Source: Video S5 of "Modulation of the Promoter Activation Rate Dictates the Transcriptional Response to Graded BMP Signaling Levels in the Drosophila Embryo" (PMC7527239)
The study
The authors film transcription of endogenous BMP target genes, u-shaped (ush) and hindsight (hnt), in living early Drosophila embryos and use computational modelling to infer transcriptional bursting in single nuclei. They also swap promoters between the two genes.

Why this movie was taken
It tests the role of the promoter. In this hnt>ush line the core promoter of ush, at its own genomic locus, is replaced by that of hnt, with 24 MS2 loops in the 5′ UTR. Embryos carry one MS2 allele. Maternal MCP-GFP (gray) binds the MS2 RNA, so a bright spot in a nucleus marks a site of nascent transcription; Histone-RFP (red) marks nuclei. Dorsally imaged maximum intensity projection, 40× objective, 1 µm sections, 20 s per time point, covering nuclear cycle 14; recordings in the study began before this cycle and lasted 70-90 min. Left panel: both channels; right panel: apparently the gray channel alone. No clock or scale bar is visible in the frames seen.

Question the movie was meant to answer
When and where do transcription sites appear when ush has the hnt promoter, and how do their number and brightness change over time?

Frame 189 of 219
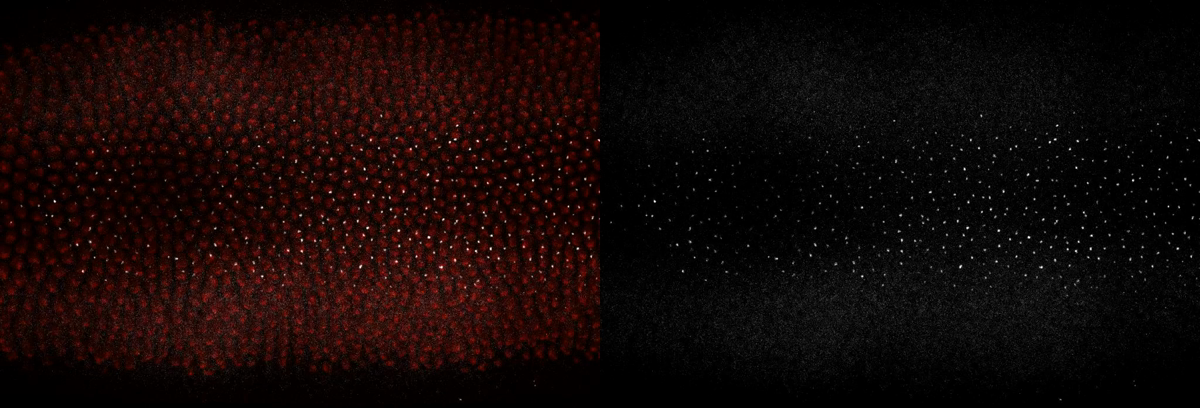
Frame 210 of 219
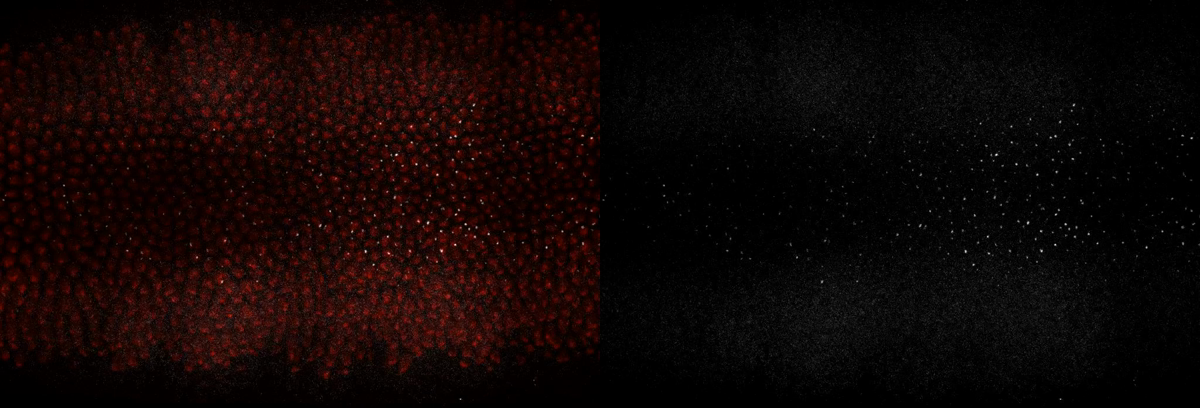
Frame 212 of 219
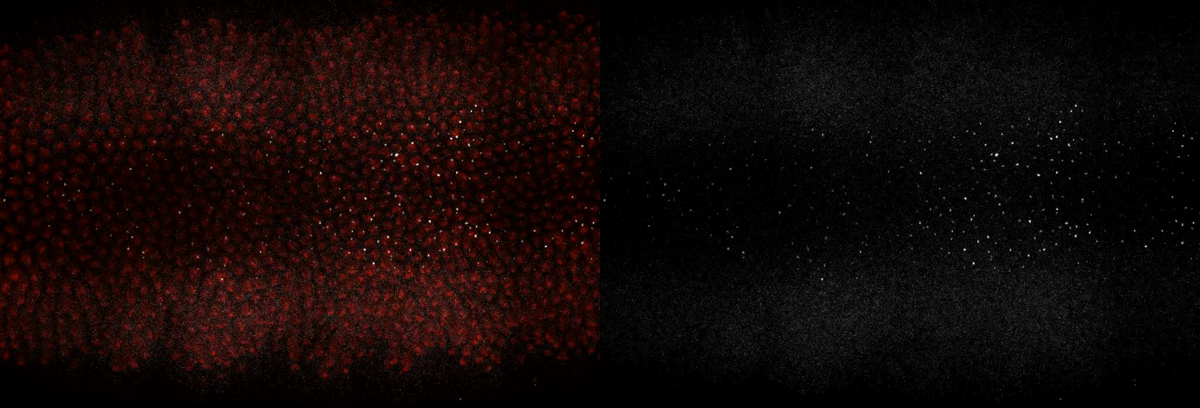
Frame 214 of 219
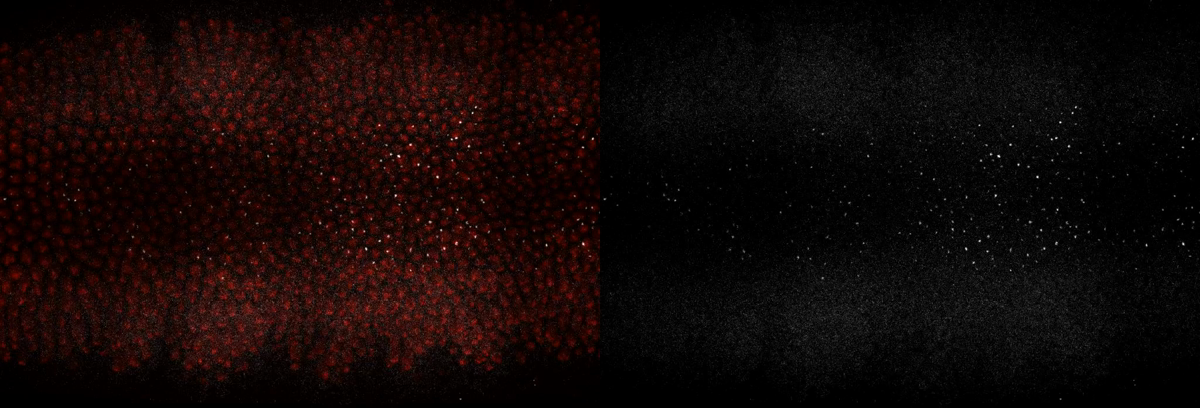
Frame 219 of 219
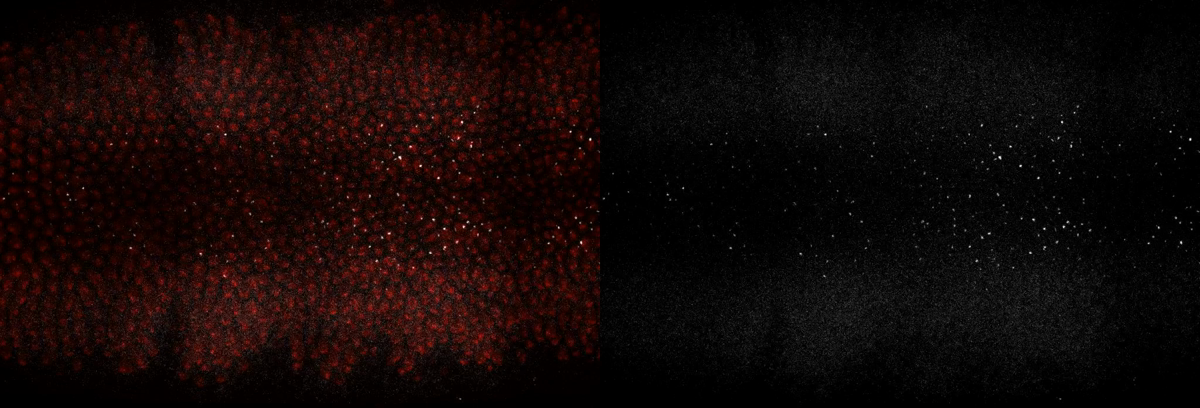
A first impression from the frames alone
During shutdown, strong sites remain near the borders while the midline empties. Seen: by frames 206-219 many of the brightest remaining sites lie off the midline, in groups toward the two sides, with a sparse centre. Known: BMP signalling concentrates at the midline before gastrulation, so simple loss of input should silence the border first. Inference: a high-BMP-induced repressor, earlier commitment of midline nuclei, or exhaustion after earlier onset could silence the centre first. Loss of midline nuclei from the imaged depth is a serious alternative because Histone-RFP also dims there late.

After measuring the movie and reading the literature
Centre of active band may fade slightly first
As the fly gene u-shaped shuts down at the start of gastrulation, 28 of 99 nuclei at the centre of its band were still mostly active against 71 of 171 towards the sides, a small difference that depends on exactly where the midline is drawn and is entangled with dimmer imaging at the centre.

In the early fly embryo BMP signalling is strongest along the dorsal midline, and u-shaped (ush) turns on there first. The claim is that, in an embryo whose ush gene carries the hindsight promoter, shutdown runs the other way: the centre empties while sites near both borders persist.

The evidence against comes first. The midline here is only the centre of the active band. Shifting it by 10 px, about one nucleus, removes the effect (38/100 central vs 64/163 flank still active), and onset times could not fix it independently. Midline Histone is dimmer, and nuclei of similar brightness show no flank advantage. Scaling for Histone loss flattens the inner 60 px. Most flank nuclei (100 of 171) also go quiet, and the linear trend is not significant (p=0.11).

What remains is a weaker version. At the central midline position, 28 of 99 central nuclei and 71 of 171 flank nuclei are still mostly active late on (p=0.036). Restricting to nuclei with stable Histone, the test the first reader asked for, gives 25/64 vs 61/104, but this too fails with the shifted midline. Median off times differ by about two minutes across the band. The centre does not empty.

Wild-type ush shows the same direction at all three midline positions: 9/84 vs 27/95 at the central one, but only 9/43 vs 27/74, p=0.098, among stable-Histone nuclei. The ectopic-dpp embryo shows none, 32/83 vs 69/171. These are single embryos.

The paper gives independent support. Fig S1G, pooled from its wild-type ush embryos, shows the midline value halving between 40 and 50 min while bins about 15 um to the sides fall less, leaving a slight dip with overlapping errors. The passages read do not mention it, and the analysis ends at the cephalic furrow. Fig 6 and Fig S6, which do show hnt>ush, contain no off-time analysis by position.

Cause is untested. A fixed active period is unlikely, because onset and off time are uncorrelated in both movies. Loss of BMP input is unlikely from published pMad data. A repressor induced by peak BMP is possible, since two EGF pathway genes are repressed at the midline, but nothing here tests it.

Verdict: a small centre-first skew, possibly real in wild-type ush, fragile in this movie, overstated as emptying, and already faintly visible in the paper's supplement.

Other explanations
1. Depth, dimming and midline placement explain all of the main-movie effect (about 0.40). For: Histone covariate and terciles, 10 px sensitivity, folds and dimming. Against: dimming is nearly uniform (ratio 0.63 centre, 0.68-0.69 flank); scaling peak spots by it predicts 84-92% survival where 36-57% is seen. But after correction retention is 0.40/0.44/0.36/0.59, flat over the inner 60 px. Fits WT ush less well (0.16/0.30/0.52/0.97).
2. First on, first off with a fixed active period (about 0.03). Against: per-nucleus onset and off times are uncorrelated (rho -0.06 main, +0.02 WT).
3. Loss of BMP input at the midline (about 0.05). Against, from published work: pMad is a narrower, more intense stripe at stage 6 (PMC4933369) and static in early gastrulation (PMC5224919). Not measured here.
4. Repressor induced by peak BMP, or early amnioserosa commitment: at most 0.12 as cause, a sub-case of the best explanation. Untested. Precedent: egfr and argos are repressed at the midline by peak Dpp. Absence of the skew under st2-dpp does not discriminate.
5. Late gain of lateral activity (small). WT bins beyond 80 px rise only from 0.01-0.07 to 0.03-0.08, near noise.

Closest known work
Nearest: PMC7527239 (opened, source), Fig S1G: start of the same effect in WT ush, pooled. Left as new: only its possible continuation into gastrulation and its weak presence in one hnt>ush embryo.
PMC4933369 (opened, passages): pMad sharp at stage 6; egfr and argos repressed at the midline by peak Dpp. Fixed tissue, other genes, no ush shutdown.
PMC5224919 (opened, passages): Drosophila pMad domain static in early gastrulation. Concerns input, not ush transcription.
PMC11381920 (opened, passages): live Medea-GFP narrows to an intense midline peak while pnr transcription persists laterally after its signal has gone. Different gene, no midline shut-off, ends at gastrulation.
PMC11701513 and PMC7982776: search hits only, not opened.

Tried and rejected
Fixed image strips rejected because one flank moves about 28 px. Assignment within 7 px caught only 73-81% of spots, so tissue coordinates and one-to-one matching within 10 px were used. The covariate regression in a check failed on missing values (its slope 0, p=1 is invalid) and was redone in a check. A stricter spot threshold keeps the direction but loses significance (main p=0.17, WT p=0.12). Locating the midline from onset times failed in both movies (CIs wider than the image), so midline error cannot be ruled out. Outermost bins and ush>hnt not used, spots near noise. One embryo per genotype, nuclei not independent. Literature searches found no published midline-first ush shutdown.

